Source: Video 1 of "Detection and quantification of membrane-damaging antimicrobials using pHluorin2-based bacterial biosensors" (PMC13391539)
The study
The authors make live bacteria that express pHluorin2, a pH-sensitive GFP derivative, and describe protocols that use them to detect membrane-damaging antimicrobials such as bacteriocins.

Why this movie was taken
It follows single cells over time. Listeria innocua LMG2785/pNZ-pHin2Lm, grown in a microfluidic chip, are perfused with medium and then with medium containing 2.5 µg/ml nisin Z, a bacteriocin; a label gives the nisin concentration. Each frame overlays phase contrast with two false-colour fluorescence channels, excited at 390 nm and 472 nm, both read at 520 nm. The balance between the two channels reports the pH around the protein inside the cell. Which colour is which channel is not stated. 100x oil objective; scale bar 10 µm. The printed clock runs from 00:00 to 01:59; its units are not given (the paper's figure is timed in seconds, its protocol mentions 1 min intervals).

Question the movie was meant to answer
Does the fluorescence of the bacteria change when nisin is supplied, and if so how, when and in which cells?

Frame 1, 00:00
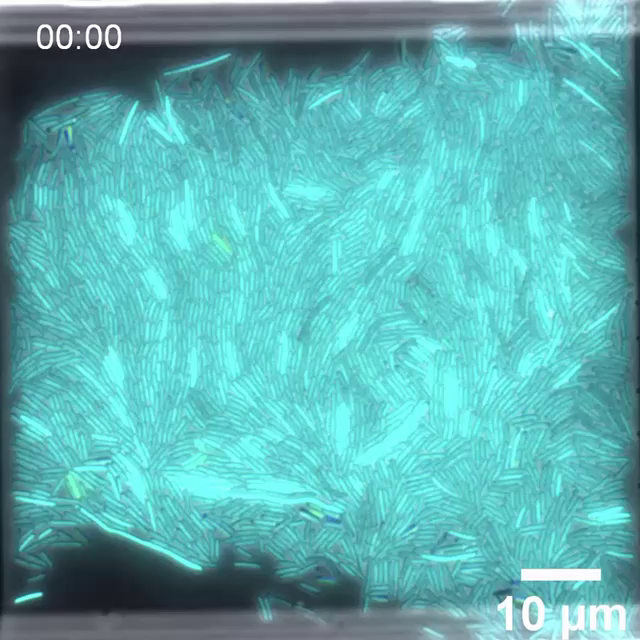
These are Listeria innocua, Gram-positive rods that carry the cytoplasmic pH sensor pHluorin2 on a plasmid. Living Listeria hold their interior near neutral or slightly above (pH 7.6-8.0 in L. monocytogenes, PMC6297387) by pumping protons out, largely through the F1Fo-ATPase, behind a membrane that protons barely cross. In pHluorin2, acidification lowers excitation at 390 nm and raises it near 470 nm, so the balance between channels reports pH largely independently of how much sensor a cell contains. Nisin binds the cell-wall precursor lipid II and assembles pores with it. If the medium is more acidic than the cytoplasm, those pores should let internal pH fall toward the outside value.

No nisin label is visible, so this appears to be the baseline. The bacteria have grown into a crowded, mostly single-layered sheet of aligned rods, and nearly all share one channel balance, consistent with intact membranes and a common internal pH. Groups of neighbouring, parallel cells glow more strongly in that same balance; they are probably sister lineages inheriting more plasmid or sensor, though overlapping cells could contribute. A few rods inside the sheet differ in balance with their two channel images aligned, so they may be acidified, damaged or dead before treatment. Some odd-looking rods near the open edges instead show the two channels side by side, which means they moved between exposures. One frame cannot show whether the sheet is still growing.

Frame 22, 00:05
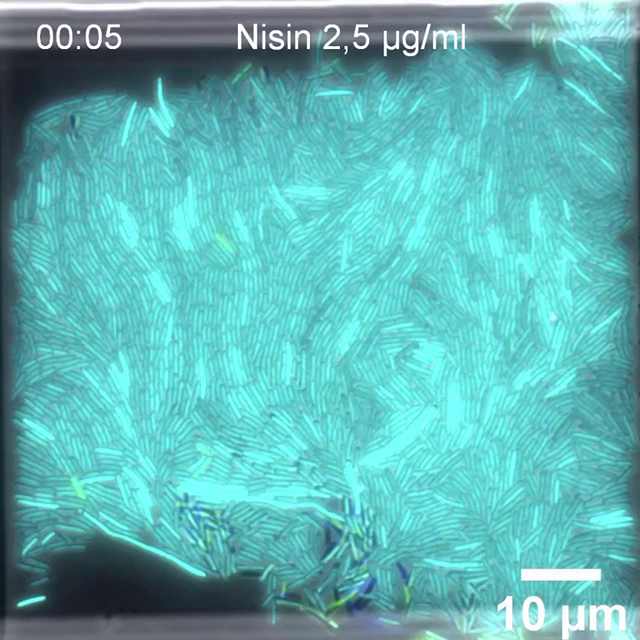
Nisin has only just been supplied, and the sheet as a whole has not responded: nearly all packed cells keep their baseline channel balance, so there is no sign yet that their proton barrier has failed. Nisin may still be washing in, diffusing between tightly packed cells, or accumulating on lipid II before enough pores form.

What changes is the position of the cells. Loosely held rods at the lower edge stir intermittently before nisin, then shift abruptly when the label appears, opening gaps and spreading into free space, while the interior is only slightly displaced. A flow or pressure disturbance at the medium switch is the likeliest cause; growth would be more gradual. Many of these rods show the two channels as side-by-side copies, meaning they moved between exposures, so they are not evidence of acidification.

The few stationary interior cells with an unusual balance keep it throughout, so their altered state predates nisin.

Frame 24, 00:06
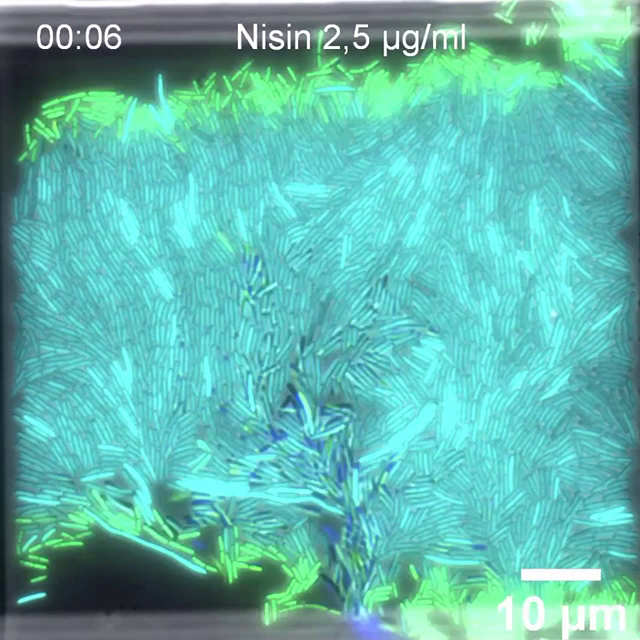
Nisin now breaches the outermost cells: rods along both open edges of the sheet switch channel balance within one clock step, in a band several micrometres deep, while most of the interior keeps its baseline. The switched cells largely lose one channel and keep the other, without the doubled outlines of moving cells. That fits cytoplasmic acidification through lipid II-nisin pores, the surviving channel then probably being 472 nm excitation. The sharp boundary, with few intermediate cells, suggests that nisin enters from the flowing medium and that outer cells bind much of it, delaying its arrival deeper in.

A few bright, elongated rods at these same edges have not switched. They may resist nisin or respond later, but saturation in both channels could hide a change.

Separately, the packing loosens from the lower edge deep into the centre. Cells there shift and gaps open, but their channel images are offset, so this reports movement, perhaps flow-driven, rather than pH.

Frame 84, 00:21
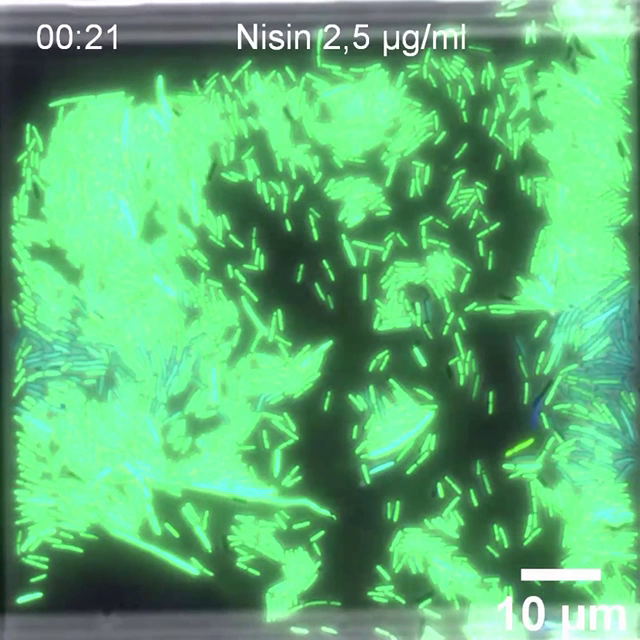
Nisin permeabilizes nearly the whole population in this interval. The acidification front advances inward from both open edges at roughly 1.5-2 µm per clock step, and the last cells near baseline are packed pockets at the side margins, midway between those edges. This supports delayed delivery, probably slow diffusion plus binding to lipid II in outer cells; in a chip described for this strain the chambers are only about 0.65 µm high (PMC11199691), so nisin would have to pass between the cells. As they switch, cells brighten in the retained channel while losing the other, which fits a pH shift better than sensor leakage or bleaching. Nearly all keep their rod outlines and sensor, with no obvious lysis; nisin pores are probably too small to pass a GFP-sized protein. The first exceptions appear from about 00:19, when isolated rods near the sheet's open edges and gaps are dark beside bright switched neighbours, so signal loss begins in a few cells before the front has finished.

Cells are also swept from the centre, leaving channels and islands. The first channel opens among cells still at baseline, so acidification is not needed for detachment, and flow is the likelier cause. Cells beside it do not switch at once, so exposure and pore formation also take time.

Most bright elongated rods now shift too, suggesting delay rather than resistance; a few keep some baseline signal.

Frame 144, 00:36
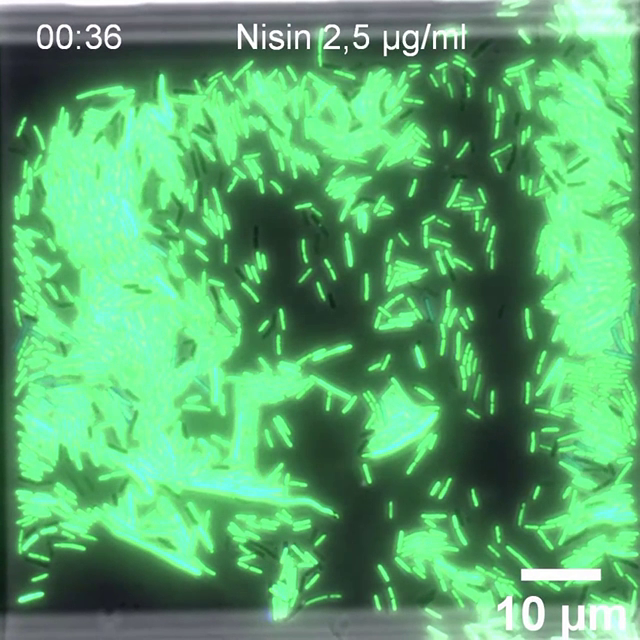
Nisin finishes permeabilizing the protected pockets, while a growing minority of cells enters a second stage and goes dark. At the side margins the pockets near baseline shrink to a few rods, mostly by 00:31. Switched and unswitched neighbours are mixed there, so cells differ in sensitivity as well as exposure. A rod in a central island beside open channels keeps near-baseline balance throughout, which delayed delivery alone cannot easily explain. It looks dim only next to its brightened neighbours: it is about as bright as cells that had not yet switched, so it probably still has its proton barrier and is less susceptible.

Dark rods multiply through the interval, first along the upper edge, the margins and the gaps, while adjacent cells stay bright. That patchiness argues against uniform bleaching. These cells keep rod outlines, so the envelope probably persists while sensor leaks out or is degraded, or stronger acidification quenches it.

Flow continues clearing cells, joining the side channel, and loosens the remaining packing.

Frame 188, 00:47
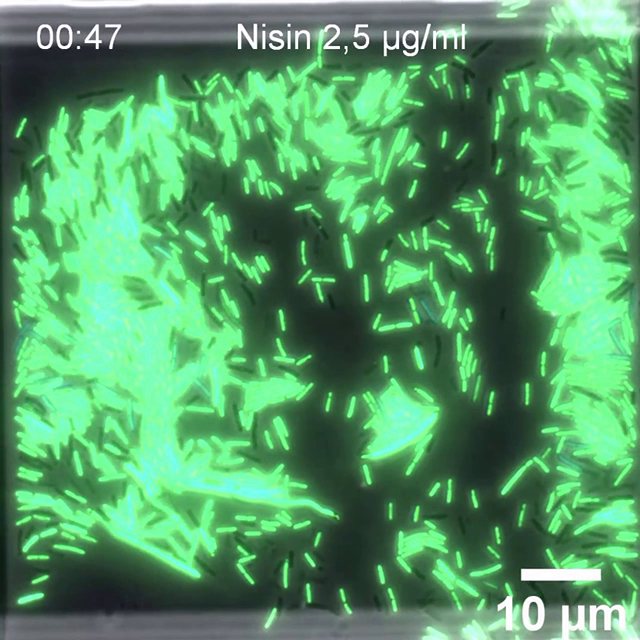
The second stage now spreads: many more permeabilized cells lose the remaining pHluorin2 signal, while the earlier channel-balance switch has little left to convert. Darkening is densest near the open edges and in the loosening margins, and a long bright rod at the upper edge goes dark in place with its outline intact. Few rods look half-dim, so each cell probably loses its signal quickly once it starts. Intact, phase-dark bodies argue against complete lysis; a later, larger envelope defect could release sensor, though quenching or degradation remains possible.

The edges acidified first, so time since permeabilization probably matters. Yet many isolated, well-exposed central rods stay bright, so individual susceptibility must matter too. The packed side masses also look bright, but stacking could hide dark cells there. A few dim, near-baseline rods still persist.

Flow keeps dismantling the sheet: a strand of the central island breaks away, while bright rods lodge in the side channel, so cells are redistributed as well as lost.

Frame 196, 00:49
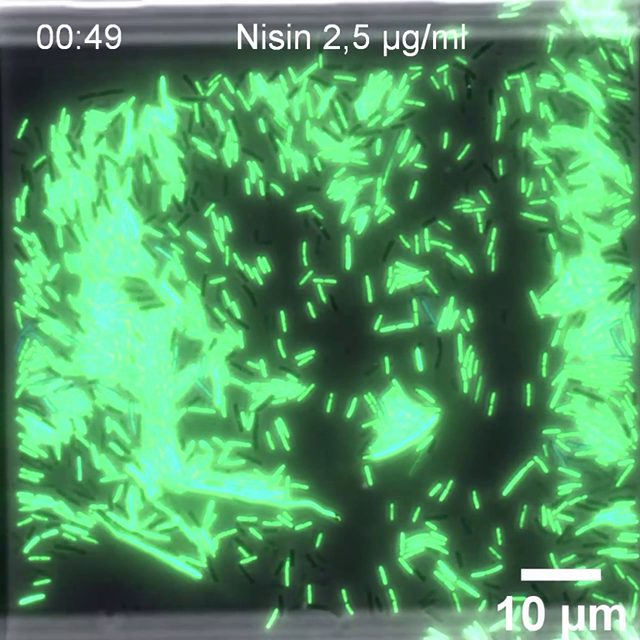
Permeabilized cells keep losing their remaining pHluorin2 signal one at a time, and these two clock steps show how fast each loss is. A rod beside the small central fan of cells is still bright at 00:47 and dark by 00:48, with its outline intact, while its neighbours stay bright. Over the next step, a long rod in the loosening upper cluster fades to an intermediate level, as does one beside the packed central island. So the loss takes roughly a clock step or less in some cells, with partly dim stages occasionally caught. A sudden sensor leak through a larger envelope defect is plausible, but quenching or proteolysis is not excluded. Such abrupt, unsynchronised losses again argue against uniform bleaching.

The upper cluster spreads further, with dark rods among bright ones, and rods shift near the dim, near-baseline rod in the centre. That rod still persists, though without visible growth its survival is unproven.

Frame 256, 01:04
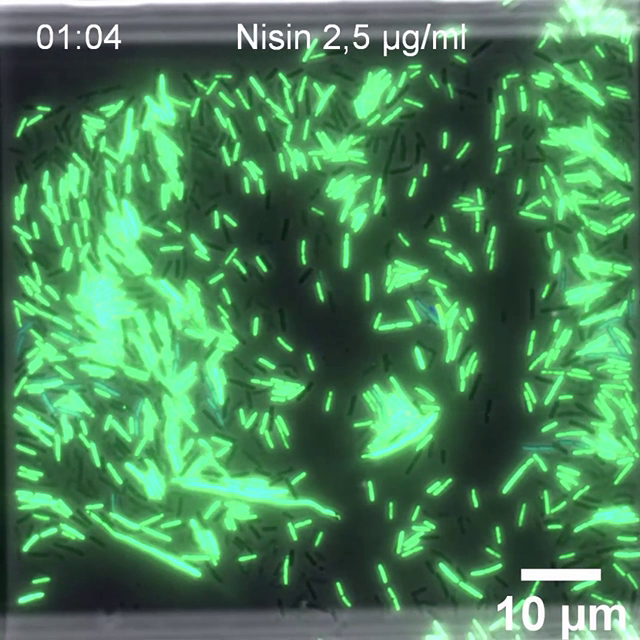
Loss of the remaining pHluorin2 signal spreads through the permeabilized population, and no switched cell visibly regains its baseline channel balance. Dark rods now crowd the upper and side margins, and isolated rods beside the central island keep fading one by one without moving. Their outlines persist, so complete lysis is still not evident. The long upper rod that was partly dim at 00:49 is dark by 00:50, whereas a shorter rod lying against it is still bright at 00:51 and dark only by 00:54. So each of these cells empties within a few steps at most, but even touching neighbours start at different times, which favours a local envelope failure in each cell over a shared change in the medium; degradation or quenching is not excluded.

The side masses thin and break up, most abruptly where the inner bulge of one collapses between 01:01 and 01:04. Dark cells appear among the loosened bright ones, so stacking probably did hide some, although others darkened during the interval. More near-baseline rods also become visible as the glow around them falls. They seem dim only beside switched cells, being about as bright as ordinary unswitched cells, and a leaky dead cell should have switched with the rest; so they may be cells whose barrier still holds, although no growth proves it. The odd channel balance beside the central near-baseline rod comes with shifting neighbours, so it probably reflects movement.

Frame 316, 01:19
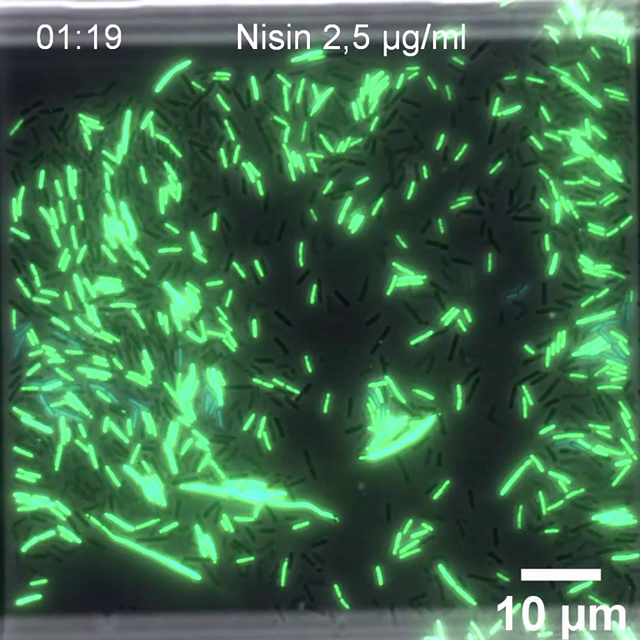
The permeabilized population keeps losing its remaining pHluorin2 signal, and this second stage now reaches deep into the side masses. The larger mass has thinned from a glowing, stacked block to scattered bright rods among many dark ones, through both cell losses and darkening. In the small central fan, where movement is small, rods go dark at different times, leaving only a few bright; a rod just above it is bright at 01:11 and dark by 01:14. Dark bodies persist, so sensor leakage through a larger envelope defect still fits better than complete lysis, with quenching or degradation possible.

The lowest long filaments remain bright, perhaps because they start with more sensor or leak more slowly.

The near-baseline central rod turns at 01:09 and is gone from its place by 01:10. A near-baseline rod is then seen drifting past the packed island and toward the lower open edge at 01:10-01:12, probably the same cell carried off by flow, its channel balance unchanged. A near-baseline pair, first visible beside the narrower side mass, moves out into the cleared channel at 01:18 and also keeps its balance. It lies alone in open medium, so shielding by neighbours cannot explain its present balance. Other such rods show as the packed island thins, probably previously masked by bright neighbours rather than recovering.

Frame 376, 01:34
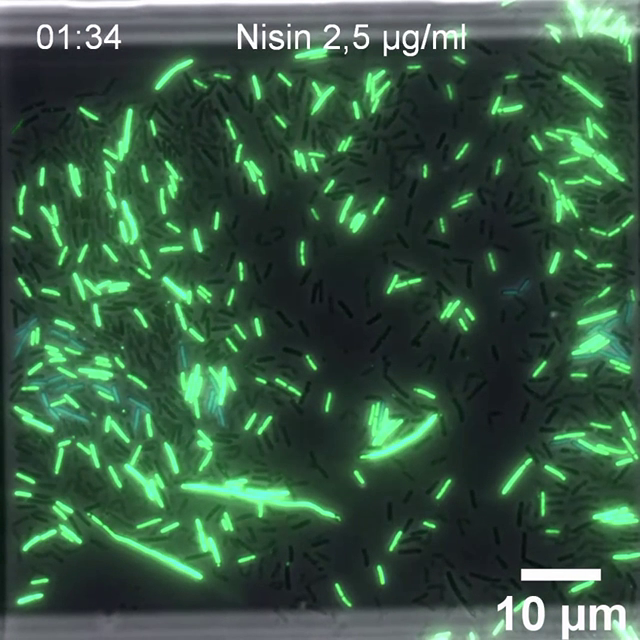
The permeabilized cells keep emptying or quenching their remaining pHluorin2, and the bright population falls sharply while many dark bodies stay in place. Much of the larger side mass now moves little, so its decline comes more from darkening than from flow removing cells. One stacked cluster there loses most of its glow between 01:21 and 01:26. A long rod near the lower edge goes dark with its body still present. Timing remains individual: beside that cluster, a few rods are partly dim by 01:26 and still so at 01:34, so loss can be slow or incomplete, as a small or partial leak would allow. The long filaments stay bright.

The near-baseline rods in the side margins hold their position and signal while neighbours fade. Each channel stands out from its surroundings about as much as in untreated cells, so a sensor-poor or merely autofluorescent state is not needed to explain them; the simplest reading is that their interior pH never collapsed. In sparse cultures of this strain, a minority likewise kept a live-type signal after 30 min in 2.5 µg/ml nisin (PMC11199691). Without growth, their survival remains unproven. No switched cell visibly recovers.

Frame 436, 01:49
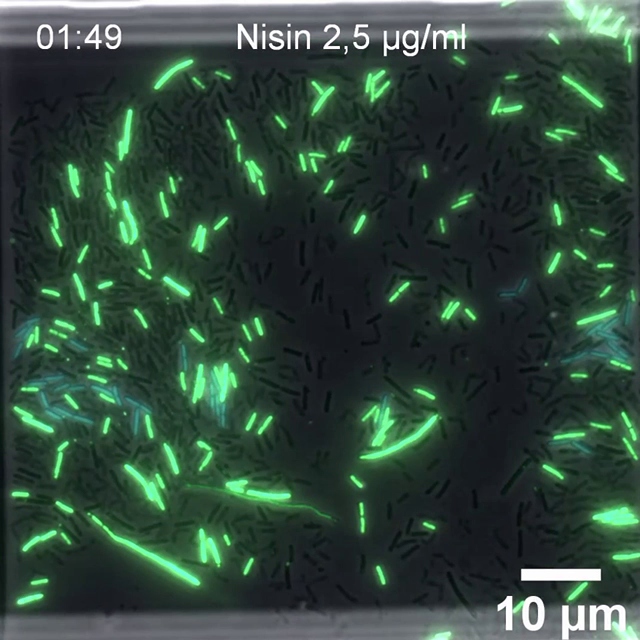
The permeabilized cells keep losing their remaining pHluorin2, and now even one of the long filaments gives out. The upper filament is fully bright at 01:41, dimmer by 01:44 and only a faint thread by 01:49. It fades along its whole length, while short rods lying against it stay bright. That fits sensor draining from a continuous or linked cytoplasm through a growing envelope defect, although quenching or proteolysis remains possible. Its long-lasting brightness therefore meant delay, not resistance. The other filament still holds its signal.

Timing stays individual elsewhere. A short row of rods beside the larger side mass disappears from fluorescence by 01:41, and a long rod at the opposite side dims by 01:44 and is dark by 01:46, leaving its body behind.

As bright neighbours fade, more near-baseline rods show in the side margins and the central island. Their own signal in the baseline-specific channel stays nearly level while the surrounding glow falls, so they are being unmasked rather than recovering. Their grouping suggests shared lineage or local conditions, but they show no visible growth.

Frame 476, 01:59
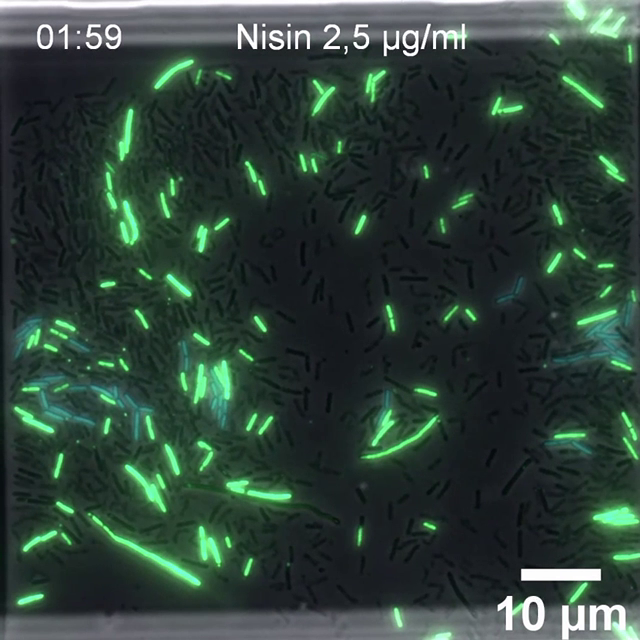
The permeabilized cells keep losing pHluorin2 as the movie ends, and some neighbours now fail almost together. In the larger side mass, a bright side-by-side pair vanishes from fluorescence between 01:52 and 01:54, and two nearby rods go between 01:54 and 01:55, while cells around them stay bright. Such pairs may be sisters sharing envelope properties, but chance is possible. The upper filament's last faint thread disappears, leaving a continuous dark body, so it lost its sensor signal without breaking apart. The large curved rod in the central island also dims but keeps its signal; the lower filament remains bright.

A rod pair that seems to appear in the centre at 01:56 probably moved from just above, where a bright pair disappears at the same step, so it is not recovery.

The near-baseline rods persist, as bright as ordinary unswitched cells but without visible growth. Overall, nisin caused a rapid, edge-first shift consistent with acidification, then slow, individually timed signal loss that began in a few cells before the shift was complete. No switched cell visibly recovered, though viability was not tested.

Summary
Listeria innocua keeps its cytoplasm near neutral by pumping protons out across a tight membrane, and pHluorin2 reports that pH as a balance between two excitation channels. Nisin, from other work, forms pores with lipid II that let this gradient collapse. At 00:00 nearly all the packed cells share one balance. When nisin is supplied at about 00:05, cells move first, probably through flow. By 00:06 the outermost rods at both open edges switch balance, as acidification would produce. The front moves inward at roughly 1.5-2 µm per clock step, leaving only side-margin pockets near baseline at 00:21; most of these switch by about 00:31. Flow meanwhile clears much of the centre.

A slower second stage overlaps the end of the first. From about 00:19 a few switched cells, and then more and more, lose their remaining signal at individual times, within about one clock step or over several, while dark bodies stay in place. By 01:59 most remaining cells are dark; some bright rods and clusters of near-baseline rods persist. No switched cell visibly recovers.

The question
Yes, fluorescence changes, and the movie shows clearly how, when and where. Nearly all cells switch channel balance, starting at the open edges by 00:06 and reaching most of the sheet by 00:21. Most then darken individually, from about 00:19 to the end (compare 00:27, 00:49, 01:19 and 01:59). Exceptions are the near-baseline rods and the cells still bright at the end.

The cause is only partly answered. The switch fits acidification through nisin pores, but channel identities, a pH calibration and a nisin-free perfusion control are missing here. Clock units are unstated, so absolute rates are unknown, and viability was not tested.

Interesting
1. Acidification and signal loss are separate steps. Delayed, individually timed darkening, with touching rods failing steps apart (00:50 and 00:54) and a whole filament draining (01:41–01:54), suggests a later, larger envelope defect releasing sensor. Confidence: high that the stages differ, low on mechanism. Test: add propidium iodide, assay pHluorin2 in the effluent, and clamp pH to check quenching.

2. Near-baseline rods at 01:59 cluster largely where the last unswitched pockets lay at 00:21, yet one pair lies alone in open medium from 01:18. They are about as bright as ordinary unswitched cells and only look dim beside switched ones, so they probably never lost their pH gradient. Sparse cells of this strain also included a minority with live-type signal at 2.5 µg/ml, and rare cells that partly regained pH (PMC11199691). Confidence: moderate that they are unswitched, low for survival. Test: track them individually, wash out nisin, look for regrowth, and compare sensor-free cells.

3. The edge-first front suggests that outer cells bind nisin and briefly shield the interior. Confidence: moderate, since slow diffusion or uneven flow could suffice. Test: perfuse labelled active nisin alongside an inert tracer of similar size, varying cell density and nisin dose.

